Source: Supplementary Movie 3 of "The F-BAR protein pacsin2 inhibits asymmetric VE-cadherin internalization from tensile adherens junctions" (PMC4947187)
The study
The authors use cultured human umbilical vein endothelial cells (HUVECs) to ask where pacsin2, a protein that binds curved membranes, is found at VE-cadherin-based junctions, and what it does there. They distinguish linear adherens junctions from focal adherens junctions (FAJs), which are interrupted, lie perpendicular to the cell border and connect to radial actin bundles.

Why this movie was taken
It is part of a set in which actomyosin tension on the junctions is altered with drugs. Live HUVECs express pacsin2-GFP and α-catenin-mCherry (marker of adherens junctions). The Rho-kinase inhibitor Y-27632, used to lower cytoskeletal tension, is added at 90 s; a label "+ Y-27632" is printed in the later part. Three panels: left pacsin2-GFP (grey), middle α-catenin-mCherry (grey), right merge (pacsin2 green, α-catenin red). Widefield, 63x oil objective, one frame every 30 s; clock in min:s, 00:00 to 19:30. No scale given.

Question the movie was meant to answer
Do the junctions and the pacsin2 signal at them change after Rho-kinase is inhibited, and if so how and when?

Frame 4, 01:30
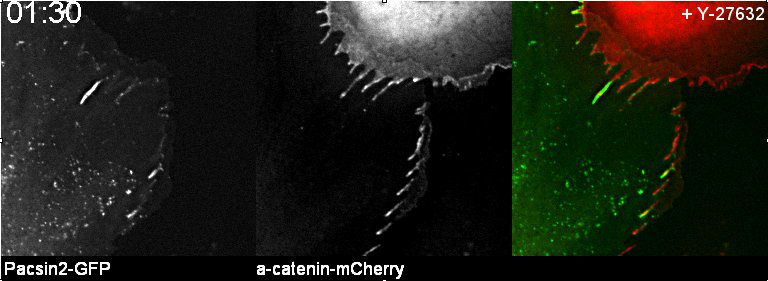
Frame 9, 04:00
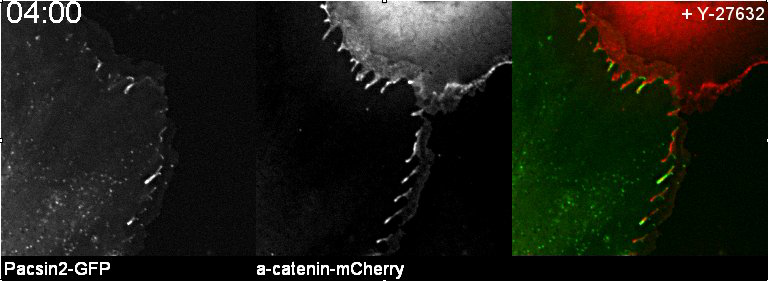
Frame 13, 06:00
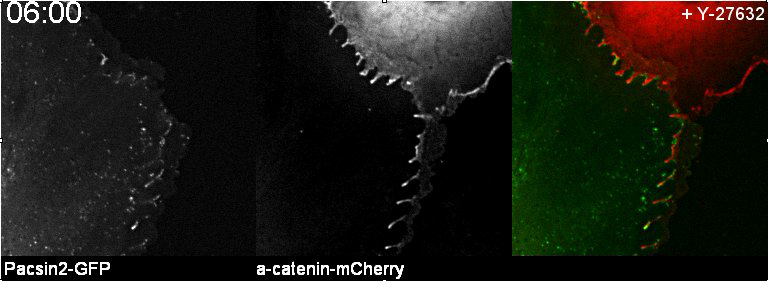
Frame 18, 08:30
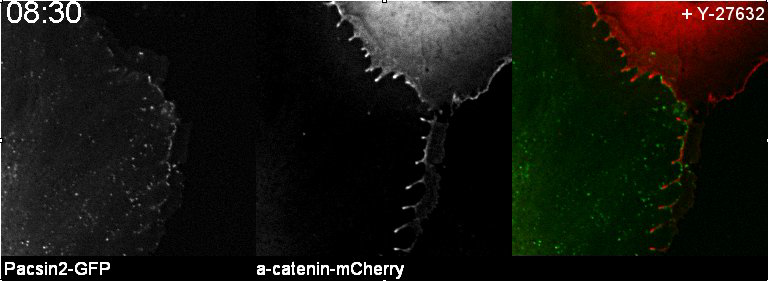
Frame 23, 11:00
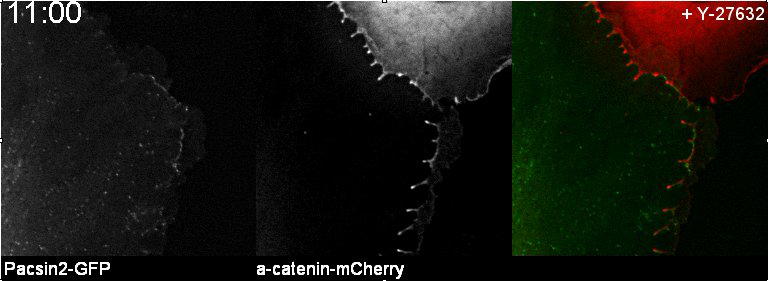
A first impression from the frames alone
FAJ-like contacts outlive their pacsin2 rods and become more perpendicular under Rho-kinase inhibition. Seen: the last strong pacsin2 rod is gone by 08:00. Many α-catenin branches with bright inner tips persist to 19:30, swing from oblique to nearly perpendicular and creep outward relative to a spot inside the left cell. Known: FAJs are regarded as tension-dependent, so low Rho-kinase activity should favour linear junctions. Inference: perpendicular shape can be kept without the state that holds pacsin2. Stable anchored tips with sliding bases, residual myosin activity (for example through MLCK or MRCK) or shear from the left cell's advance could do this. Perpendicular α-catenin shape alone would then be a poor tension readout.

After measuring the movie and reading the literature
Junction spikes outlast pacsin2 after drug, but shrink
In one movie of blood-vessel lining cells given a relaxing drug, all four tracked spike-shaped contacts stayed visible for 18 minutes, including the two that lost a strong pacsin2 coat, but three shrank by about half and only two clearly swung more square to the cell edge, so the movie does not show that they still carry tension.

No force test, actin or myosin label, vehicle control or second treated movie exists here, and branch bases were not tracked. So the cause and the tension state are untested. What follows is one cell and four branches.

Endothelial junctions pulled out into perpendicular spikes are expected to straighten when Rho-kinase is inhibited: Millan and colleagues found in fixed HUVECs that Y-27632 reduces discontinuous junctions. The first reader saw spikes that instead outlive their pacsin2 rods and turn more perpendicular.

Persistence holds: 4 of 4 tracked branches keep bright tips to the end. Rod loss holds for the only two strong rods, on D and F, which fall to near background by 07:00 and 08:30, much faster than the cytoplasmic signal. Pacsin2 then partly returns on F in the last frames, which the first reader missed.

Turning is weaker than claimed. Against a line through the tips, 4 of 4 angles rise, but against the cell's own edge only 2 of 4 do: D from 32 to 75 degrees and E from 36 to 66. E never had a rod, so turning does not depend on losing one. Three of three measurable branches also shrink by about half, at the one threshold that worked. This is what partial collapse would give, not upkeep of a tense contact. A stage jump at frame 4 and later drift were measured; net of drift, D's tip is nearly still to frame 21, E and F move 5-6 pixels and G about 13.

The best reading is that old contacts linger as shrinking, pacsin2-poor remnants, perhaps swung by the spreading edge. The second half is an inference that G and F do not support. The drug may not even be needed: by eye, untreated Movies 5 and 11 both show branches outlasting or temporarily losing rods, and Movie 5 shows tilting. My automatic tracking of Movie 5 failed.

The source paper already reports fewer pacsin2-positive FAJs after Y-27632, and its Fig. 2 shows perpendicular spikes without pacsin2 beside an actin-rich lamellipodium. Oldenburg and colleagues showed the same principle with other proteins: vinculin, VASP, zyxin and TES leave after the drug while the p120/alpha-catenin ratio is stable. What is left is the timing, turning and shortening of single branches. The warning that shape is a poor tension readout is reasonable, since the paper classes FAJs by shape, but this movie cannot prove it.

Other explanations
(1) Ordinary FAJ remodelling with the drug incidental, about 25%: untreated Movies 5 and 11 show rods lost with branches kept, and a Movie 5 branch tilts by roughly 25 deg by eye. Against, by eye only: the long upper-border FAJs shorten within minutes of the drug; the 1-min pre-drug baseline is too short to decide. (2) Residual myosin through MLCK or MRCK keeps tension on the branches, about 10%: would fit a held tip in D; against, lengths halve and tips creep outward. Untested, not excluded. (3) Stage shift, focus or bleaching, under 5%: a translation cannot rotate branches, and rod loss is local and much larger than the cytoplasmic decline; a focus change at the jump cannot be fully excluded. (4) Rods lost because branches slowed, following the paper's speed rule, possible contributor (20-30%): weak rule (r2 = 0.08, Fig. 4b); against, D's rod is brightest while its tip is nearly still. These can overlap, so they do not sum to 100%.

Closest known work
Nearest: PMC4947187 (source; opened): same cells and drug, pacsin2-free perpendicular spikes as stills plus a count; no single-branch time course, angle or length found. PMC2845098 (Millan 2010; opened, Y-27632 passages): 5 uM Y-27632 reduces discontinuous junctions in TNF-alpha-stimulated HUVECs, mostly linear junctions remain and VE-cadherin level is unaffected; fixed cells, no pacsin2; it speaks for straightening, against long persistence as the rule. PMC4661603 (Oldenburg 2015; opened, passages): Y-27632 in live HUVECs removes radial stress fibres, vinculin, VASP, zyxin and TES rapidly while the p120/alpha-catenin ratio is stable; same principle, other proteins. PMC5219012 (review; opened, passages): FAJs defined by perpendicular tensile actin. PMC8110786 (opened, passages): pacsin2 at asymmetric junctions, no drug match. PMC13404086 (opened, no match to search words). PMC6119192, PMC5738342 (abstracts only): lamellipodia remodel junctions. Left as new: only the per-branch timing, turning in 2 of 4 and halving in 3 of 3, in one cell.

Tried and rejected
Went against the reading: edge-relative angle shows no rise in F and G; G's tip moves about 13 px net of drift; pacsin2 returns on F; E turns without ever having a rod; untreated movies show the same pattern. Failed measures: the edge finder caught debris or the frame bottom in early frames for F and G (overlay), so those edge angles were dropped; a length threshold relative to the brightest tip broke off early, as did the absolute threshold of 45, so lengths rest on one threshold, 25; branches A and C were dropped because the ridge follower jumped to other structures. Automatic tracking in untreated Movie 5 lost the right branch after about frame 85 and gave pacsin2 values near zero on the left branch where a rod is visible; it failed as a positive control, so all control statements are by eye. The first reader's in-cell reference spot was rejected because two such spots move differently.

